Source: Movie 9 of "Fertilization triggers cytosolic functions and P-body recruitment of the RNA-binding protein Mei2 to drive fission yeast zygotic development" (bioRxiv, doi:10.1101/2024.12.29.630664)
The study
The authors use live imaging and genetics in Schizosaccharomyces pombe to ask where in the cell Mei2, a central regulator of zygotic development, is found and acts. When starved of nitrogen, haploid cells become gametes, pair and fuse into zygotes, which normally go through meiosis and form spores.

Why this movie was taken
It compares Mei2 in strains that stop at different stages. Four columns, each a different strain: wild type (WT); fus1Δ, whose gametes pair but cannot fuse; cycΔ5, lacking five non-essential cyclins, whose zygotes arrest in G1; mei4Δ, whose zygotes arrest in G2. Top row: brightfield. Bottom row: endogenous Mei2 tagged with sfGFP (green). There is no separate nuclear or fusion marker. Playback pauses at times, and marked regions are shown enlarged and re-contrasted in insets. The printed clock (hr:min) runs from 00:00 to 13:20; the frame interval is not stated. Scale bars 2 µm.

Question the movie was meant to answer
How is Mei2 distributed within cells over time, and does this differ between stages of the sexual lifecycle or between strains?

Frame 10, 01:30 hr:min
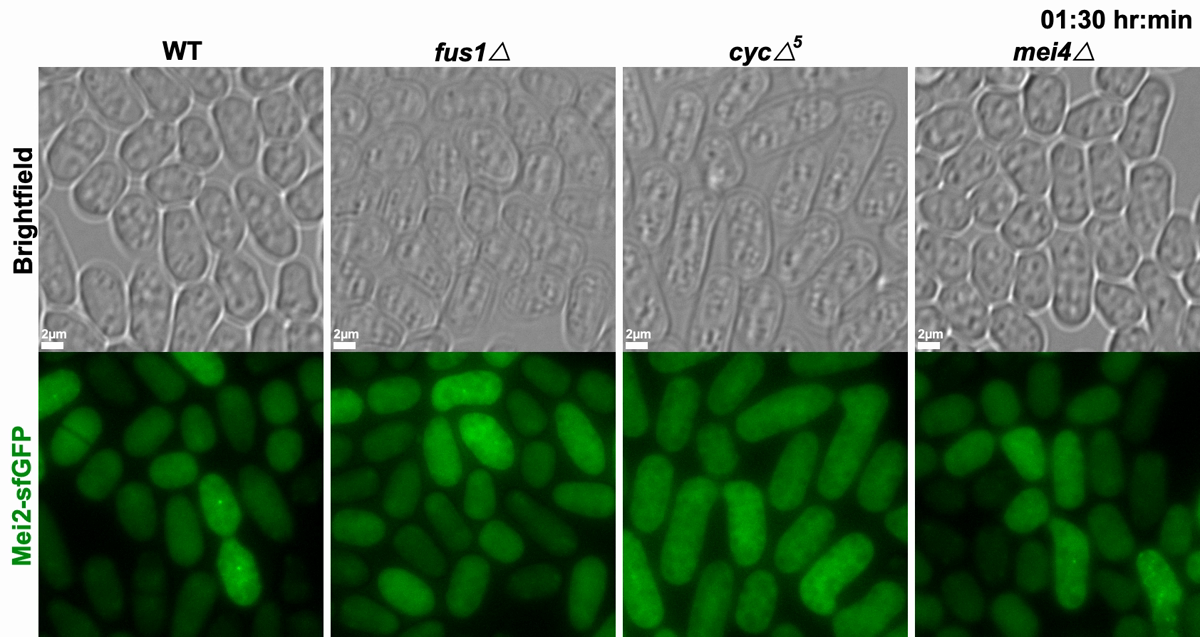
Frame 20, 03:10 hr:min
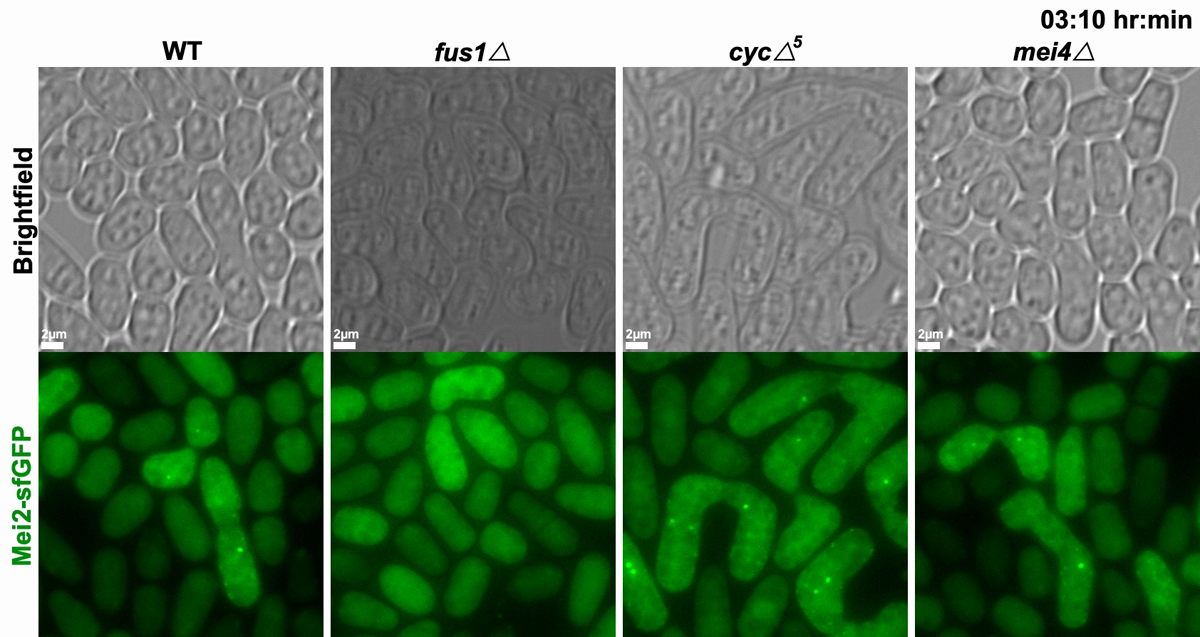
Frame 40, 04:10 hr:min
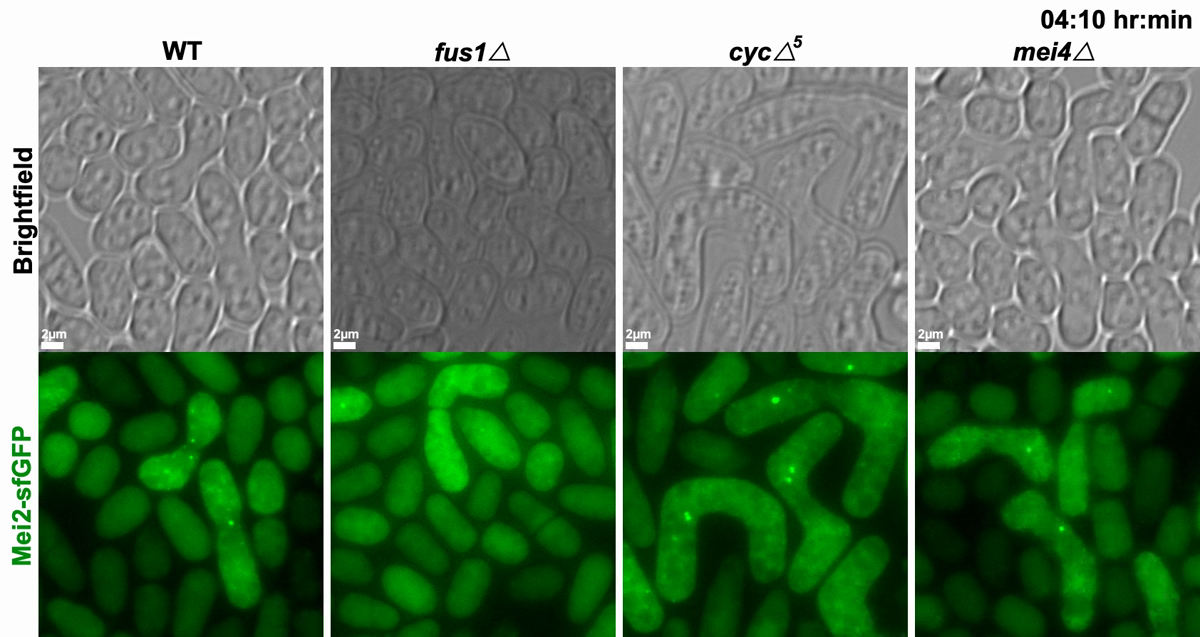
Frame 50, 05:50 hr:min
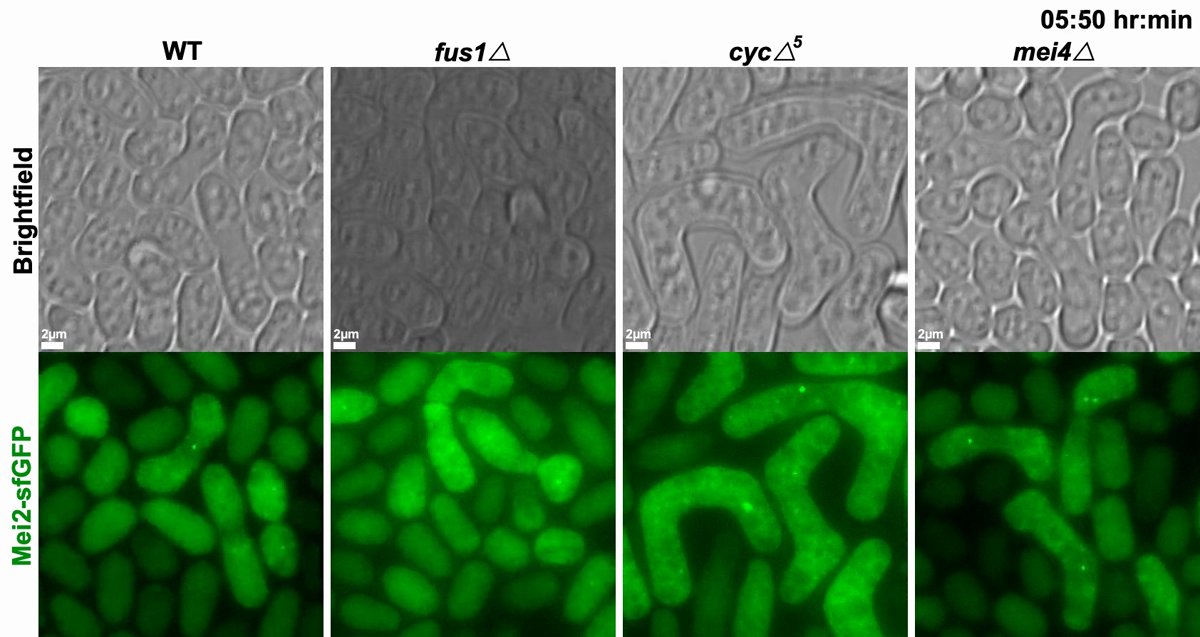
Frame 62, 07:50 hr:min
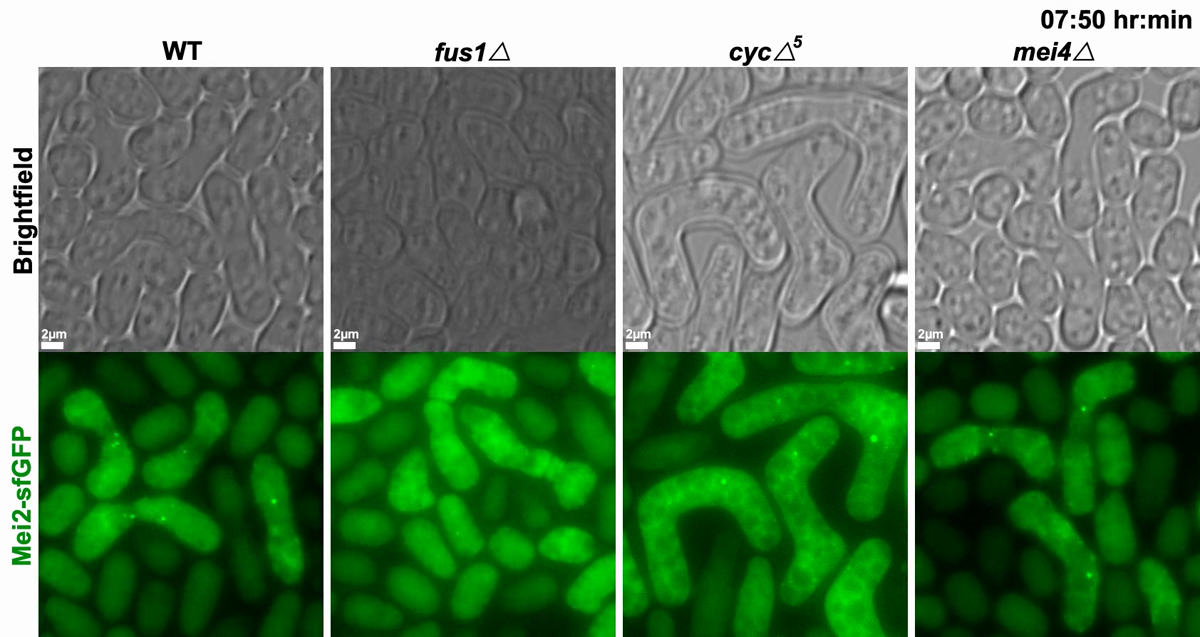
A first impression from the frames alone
In fusion-blocked gametes the Mei2 dot is a transient episode that ends while Mei2 stays high. Seen: the bent cell has an intermittent dot from about 01:20 to 03:50 and then no clear dot for hours, although its Mei2 stays high. The projecting cell has its clearest dot at about 06:20 to 07:00. The lower neighbours show faint dots at about 09:10 to 09:40, and one again at 10:30. Inference: the dot may mark a limited window during pairing and may disassemble without zygotic meiosis. Dot loss in WT zygotes would then not by itself report the end of prophase. A thin focal plane and rising out-of-focus signal could hide a weak dot.

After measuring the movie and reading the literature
Unfused yeast gametes lose their Mei2 dots
In the few mating yeast pairs examined that could not fuse, both partners formed a bright nuclear dot of the protein Mei2 at nearly the same time and had largely lost it a few hours later, although Mei2 stayed in the nucleus.

Starved fission yeast gametes pair, fuse and enter meiosis. Mei2 collects in a nuclear dot. Is that dot short-lived when fusion is blocked (fus1Δ)?

Limits first. No z-stacks, sme2 RNA or MAPK reporter exist in these movies, so the cause is untested. The one candidate I could test, the Myo52 patch at the contact, failed as a sufficient cause: after the dot episodes the patch was strong in 41 of 83 frames (pair 1) and 15 of 48 (pair 2), with dots in at most 2 of them.

The observation holds. In the main movie the bent cell shows dots at about 01:00-04:00 (9 of 19 frames) and in none of the next 18 frames while its Mei2 is kept. The projecting cell has dots at 04:00-07:00 and the bottom cell of the lower pair at 08:50-10:30; its left neighbour's dots are sporadic and weak by one measure. Two corrections: the bent cell's partner later loses much of its Mei2, and the projecting cell's dots begin earlier than the reader said. This panel blurs with time, so its late negatives are weak alone.

Movie 2B, fus1Δ with a nuclear marker, is the better test. In 4 of 4 nuclei (2 of 2 complete pairs) dots come and go: pair 1 in frames 18-47, then 0 of 43 frames in each nucleus with three isolated later detections; pair 2 in frames 50-82, then 0 of 40. An unmated cell has none in 121. Within episodes the dot is detected in only 27-67% of frames. Partners share dot frames (12 and 7); different pairs share none. Pair 1 nuclei are equally sharp by the marker before and after loss, although GFP edges become softer. Mei2 remains nuclear. Synthetic in-focus dots were recovered 65/65 but defocused ones rarely, so a dim or defocused remnant is possible. The brief gap in pair 2 coincides with lower sharpness and is not interpreted.

Thus, in these pairs, a dot can end without fusion and without loss of nuclear Mei2. That dot loss in WT need not report prophase exit is a fair caution, but untested. The apparent persistence in mei4Δ zygotes was judged by eye only.

The source paper reports the dots in fus1Δ and prints their absence at 160 and 210 min in Fig. 2B, without comment; it calls dots unstable only in mei3Δ zygotes. Figs S2, S4 and 8 do not show the fus1Δ time course. A related paper finds the pheromone MAPK still active in fus1Δ at 12 h, so signal shut-off is not an easy explanation. New here are the counted episode and its partner synchrony, from few pairs.

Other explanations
1. Focus loss or tilting cells. For: detection fails at 2.2 px blur; main panel blurs; pair 2 mid-episode gap (frames 62-69) has lower marker sharpness, 0.132 against 0.143-0.149 in dot frames; GFP edge measure in pair 1 falls after loss (0.092 to 0.075, 0.079 to 0.056). Against: marker sharpness unchanged across loss in pair 1 (0/43 frames, both nuclei); dot signal is not positively correlated with sharpness (rho -0.11 to -0.52); late dots in neighbours in the same main-movie frames. 0.13.
2. A dimmer persistent dot hidden by diffuse nuclear Mei2. For: isolated returns (frames 93-94, 124). Against: in-focus dots of observed size recovered 65/65 per nucleus. 0.2 for partial persistence.
3. Random flicker unrelated to pairing. Against: partner Jaccard 0.44-0.50, cross-pair 0; unmated cell 0/121 (one control cell only). 0.05.
4. Ageing or vacuolation of failed pairs, or light damage. For: vacuoles enlarge after loss. Against pure exposure time: pairs lose dots ~5 h apart. Not separable from time since pairing. 0.3 as upstream cause.
5. Pheromone MAPK shut-off. Against: phospho-Spk1 stays high at 12 h in a fus1Δ population (PMC13108886); single pairs untested. 0.15.

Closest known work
Nearest: the source preprint (opened; no PMC version found by title search). Same: Mei2 dots in fus1Δ pairs, and a printed frame series in which they vanish. Left as new: the counted on-off episode, partner synchrony with out-of-phase pairs, and retained nuclear Mei2 after loss. Its Discussion cites older reports of gamete dots upon meiRNA overexpression or rad24 mutation; those papers were not opened.
- PMC13108886 (opened by passages): in fus1Δ, MAPK Spk1 stays phosphorylated and nuclear-enriched at 12 h. Same arrested pairs; the passages on fus1Δ do not concern Mei2.
- PMC6789587 (opened by passages): review; dot needs meiRNA and sits at sme2 in meiotic prophase. Gamete episode not found in passages read.
- PMC4077057 (opened by passages): meiRNA dot in meiotic prophase; no unfused-gamete time course in passages read.
- PMC7815208 (opened by passages): Mei3/Mei2 mating blocks; no dot dynamics found.

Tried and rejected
- Main-movie cell masks offset by the tile header; redone.
- Pair 1 tracks on wrong nuclei; redone.
- Panel-wide spot thresholds pick edge artefacts or miss visible dots; not used. So the mei4Δ contrast (dots still visible in sampled frames to frame 72) rests on viewing a check only.
- 'Myo52 patch gates the dot': own-pair correlation positive and other-pair negative, but patch without dot in 38-40 of 41 (pair 1) and 15 of 15 (pair 2) high-patch late frames. Rejected as a sufficient cause.
- 'Dot ends because Mei2 falls': rejected for the bent cell and pair 1; the bent cell's partner does lose Mei2, but mostly after its dots end; pair 2 nuclear Mei2 dips slightly.

